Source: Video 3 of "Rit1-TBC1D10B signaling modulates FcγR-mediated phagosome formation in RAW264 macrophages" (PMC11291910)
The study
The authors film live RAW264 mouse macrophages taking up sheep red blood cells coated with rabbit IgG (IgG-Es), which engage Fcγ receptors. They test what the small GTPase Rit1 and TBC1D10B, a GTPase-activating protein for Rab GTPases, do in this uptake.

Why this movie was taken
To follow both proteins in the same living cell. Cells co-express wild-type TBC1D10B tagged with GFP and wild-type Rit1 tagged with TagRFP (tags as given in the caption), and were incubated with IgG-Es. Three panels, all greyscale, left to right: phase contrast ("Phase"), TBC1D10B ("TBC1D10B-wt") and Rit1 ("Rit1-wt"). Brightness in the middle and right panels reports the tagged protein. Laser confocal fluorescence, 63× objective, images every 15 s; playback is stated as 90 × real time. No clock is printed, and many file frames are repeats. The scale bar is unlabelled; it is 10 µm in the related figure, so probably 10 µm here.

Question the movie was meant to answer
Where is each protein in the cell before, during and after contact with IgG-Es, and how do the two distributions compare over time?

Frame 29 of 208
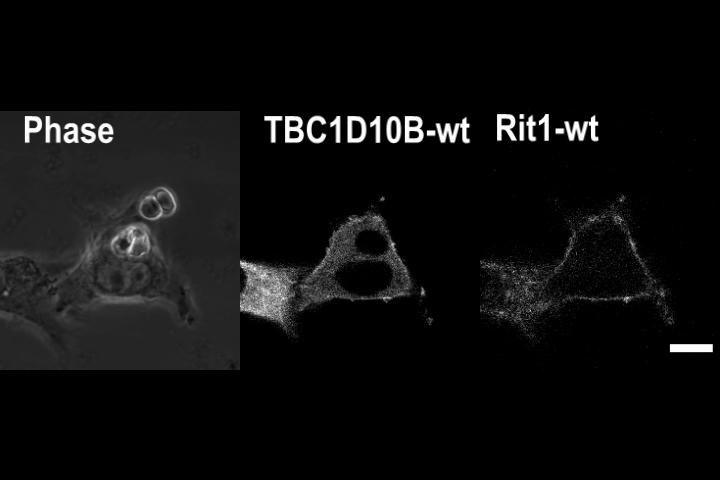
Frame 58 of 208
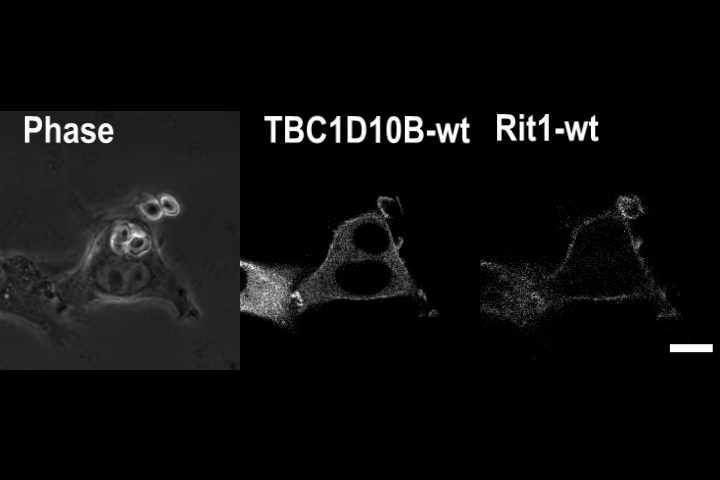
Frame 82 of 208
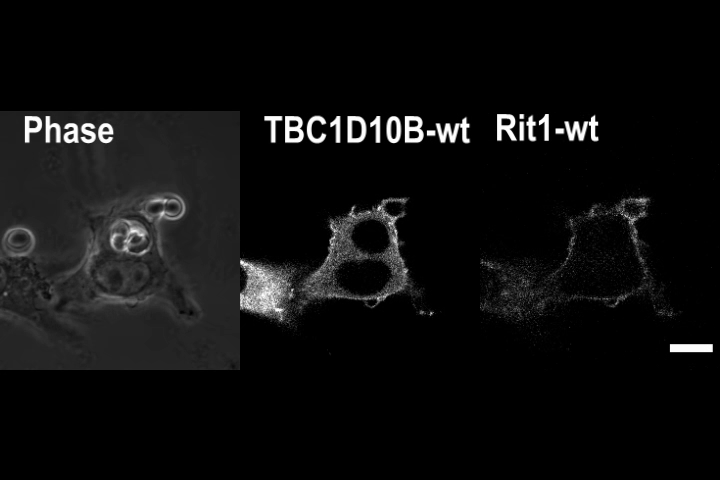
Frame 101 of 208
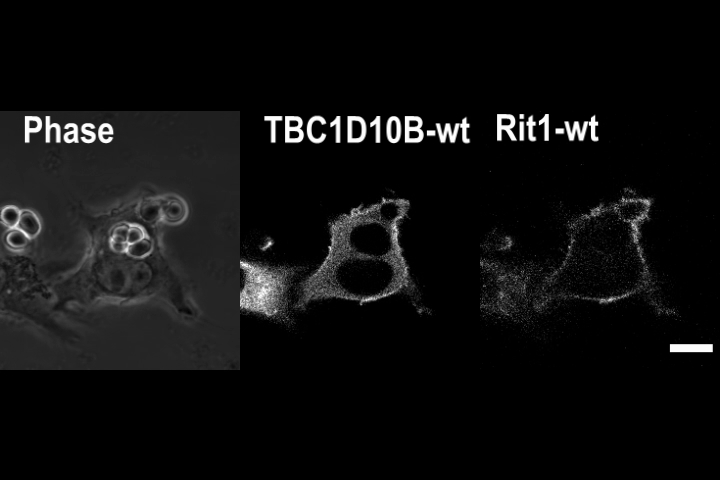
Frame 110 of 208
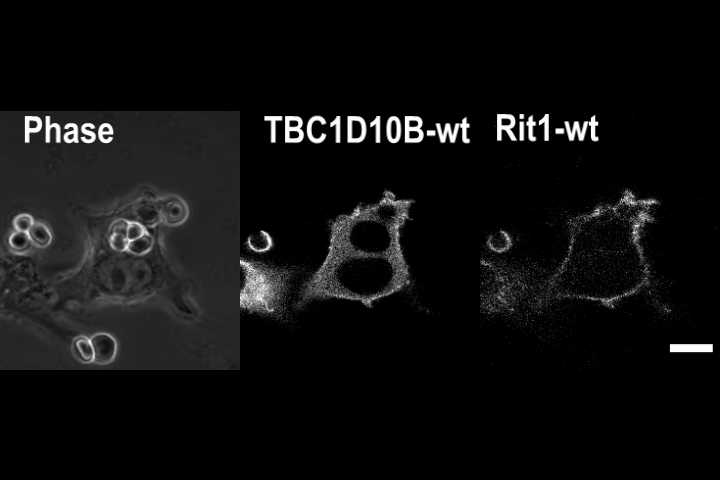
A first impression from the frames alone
Cups appear first as a patch on the erythrocyte, apparently detached from the cell body. At three separate sites, TBC1D10B and Rit1 first appear as a small spot or bar at the erythrocyte edge, with dark space between it and the macrophage body in this section (frames 24-42, 100-106, 186-206). At the first two sites the patch then grows around the cargo. A cup spreading from the cell body would look different. Inference: both proteins may concentrate where a filopodium or thin sheet touches IgG, before a broad cup connects back to the body. A connection above or below the plane is the main alternative.

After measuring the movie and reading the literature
Engulfing cups look detached in one optical slice
At three red-cell contacts on two macrophages, both proteins first show as patches that look separate from the cell in this optical slice, but a fourth contact looks joined throughout, the slice cannot show whether hidden membrane links them, and cups starting on thin extensions are already known.

When a macrophage engulfs an antibody-coated red cell, membrane is expected to spread over it from the contact. The tests that could say whether a cup truly starts apart from the body (volumes, a membrane-only marker, actin in the same cell) were not made, so the cause stays open.

What is seen: at 3 of 3 named contacts, on two macrophages in one film, the proteins are isolated from the body in section when first detected, and 2 of 3 patches become cups. A fourth contact, on the right shoulder, is joined in both channels in 10 of 10 images, so the pattern is not general. The first spot is already visible in frame 1, not first at frame 24; it grows from 0.5 to 5.0 µm² between frames 10 and 39 and is joined by frame 43. The neighbour's patch appears 2.5 µm out at frame 96 and is a near-complete cup by frame 110. The third starts 5 µm out in Rit1 at frame 182 and never encloses the red cell.

Black need not mean empty. Nearly all background is clipped to zero, and TBC1D10B spots on a cell tail without red cells also look isolated though phase shows it continuous. Rit1 fills the gap at one site of three. In Video 1 an isolated-looking ring sits on a dim stalk. The likeliest account, by inference, is a cup on a thin extension cut by one plane.

Evidence against that account: the gap is near zero at two sites of three, and in TBC1D10B at the first site for frames 20-34. No TBC1D10B haze precedes the third. In Video 2 an outlying Rit1 arc repeats the separate onset, but the signal between it and the body predates the arc, so it proves no link.

Is there special concentration? The earliest site 1 spots are close to the cell's rim in brightness; later ones reach its top range, and Rit1 exceeds the 95th percentile at frames 29 and 39. At site 3 TBC1D10B stays below the rim median. This is mixed, and not per unit membrane.

The paper reports both proteins at cups, and Fig 9 prints the neighbour's detached-looking cup without marking it. The nearest paper opened, PMC7948798, shows in 3D that Fcγ-receptor cups can arise on filopodium tips, which thicken on contact. What is left is whether Rit1 leads at such tips: one site of three, untested.

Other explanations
1. Early concentration of the two proteins at the tip of a contacting extension (about 15%; compatible with a hidden link). For: compact spot at site 1; near-black gaps at sites 2 and 3; site 1 peaks rise from about rim median to about rim 95th percentile, Rit1 exceeding it at frames 29 and 39 (79 against 76, 96 against 79). Against: earliest spots are not clearly brighter than rim; TBC1D10B at site 3 is below rim median; no membrane reference; a matching LifeAct arc in Video 2 by eye, so the pattern is not peculiar to these proteins.

2. Detached membrane left on or bitten from the erythrocyte (about 6%). For: complete gap at site 3 and no cup there by the end. Against: sites 1 and 2 grow into cups, and site 1 joins the body.

3. Autofluorescence or bleed-through (about 2%). Against: no such signal on the same erythrocyte at frames 77-86; channel proportions differ between sites.

4. Noise or repeated frames (about 2%). Against: several successive distinct images, mostly both channels.

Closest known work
Nearest: PMC7948798 (passages opened). 3D time-lapse of primary mouse macrophages taking up IgG-coated human red cells: FcγR cups arise from any contact point including filopodium tips or sides, and a filopodium tip thickens where it meets the target. Same: IgG red cells, FcγR, cup starting away from the body. Differs: membrane label and volumes, no Rit1 or TBC1D10B. Left as new: only that these two tagged proteins are in such early patches, expected since the source paper already puts both at cups.

PMC11291910 (source; passages and figures opened): same proteins at cups, starting site not discussed.

PMC3791455 (passages opened): filopodium holds a bacterium, then a lamellipodium advances; opsonin-independent, an analogy.

PMC4502309 (passages opened): Rab35 and ACAP2 at cups on zymosan; recruitment, not starting site.

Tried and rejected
Checks failed and were redone. The brightness reference in a check included part of the brighter neighbour; a check replaces it with the first macrophage's rim, and the earlier statement that the site 1 patch is no brighter than the cell edge is withdrawn for Rit1 at frames 29 and 39. Video 2 statistics in a check were contaminated by an adjacent erythrocyte; a check fixes Rit1, but LifeAct stayed contaminated, so LifeAct rests on the picture in a check. The earlier reading of Video 2's gap signal as a link is withdrawn, because it predates the arc. A crop in a check missed its target. The tail object near (211,347) in a check is the scale bar. Site 2 brightness was not compared with its own cell's rim, which is out of focus. Literature searches found no closer report.

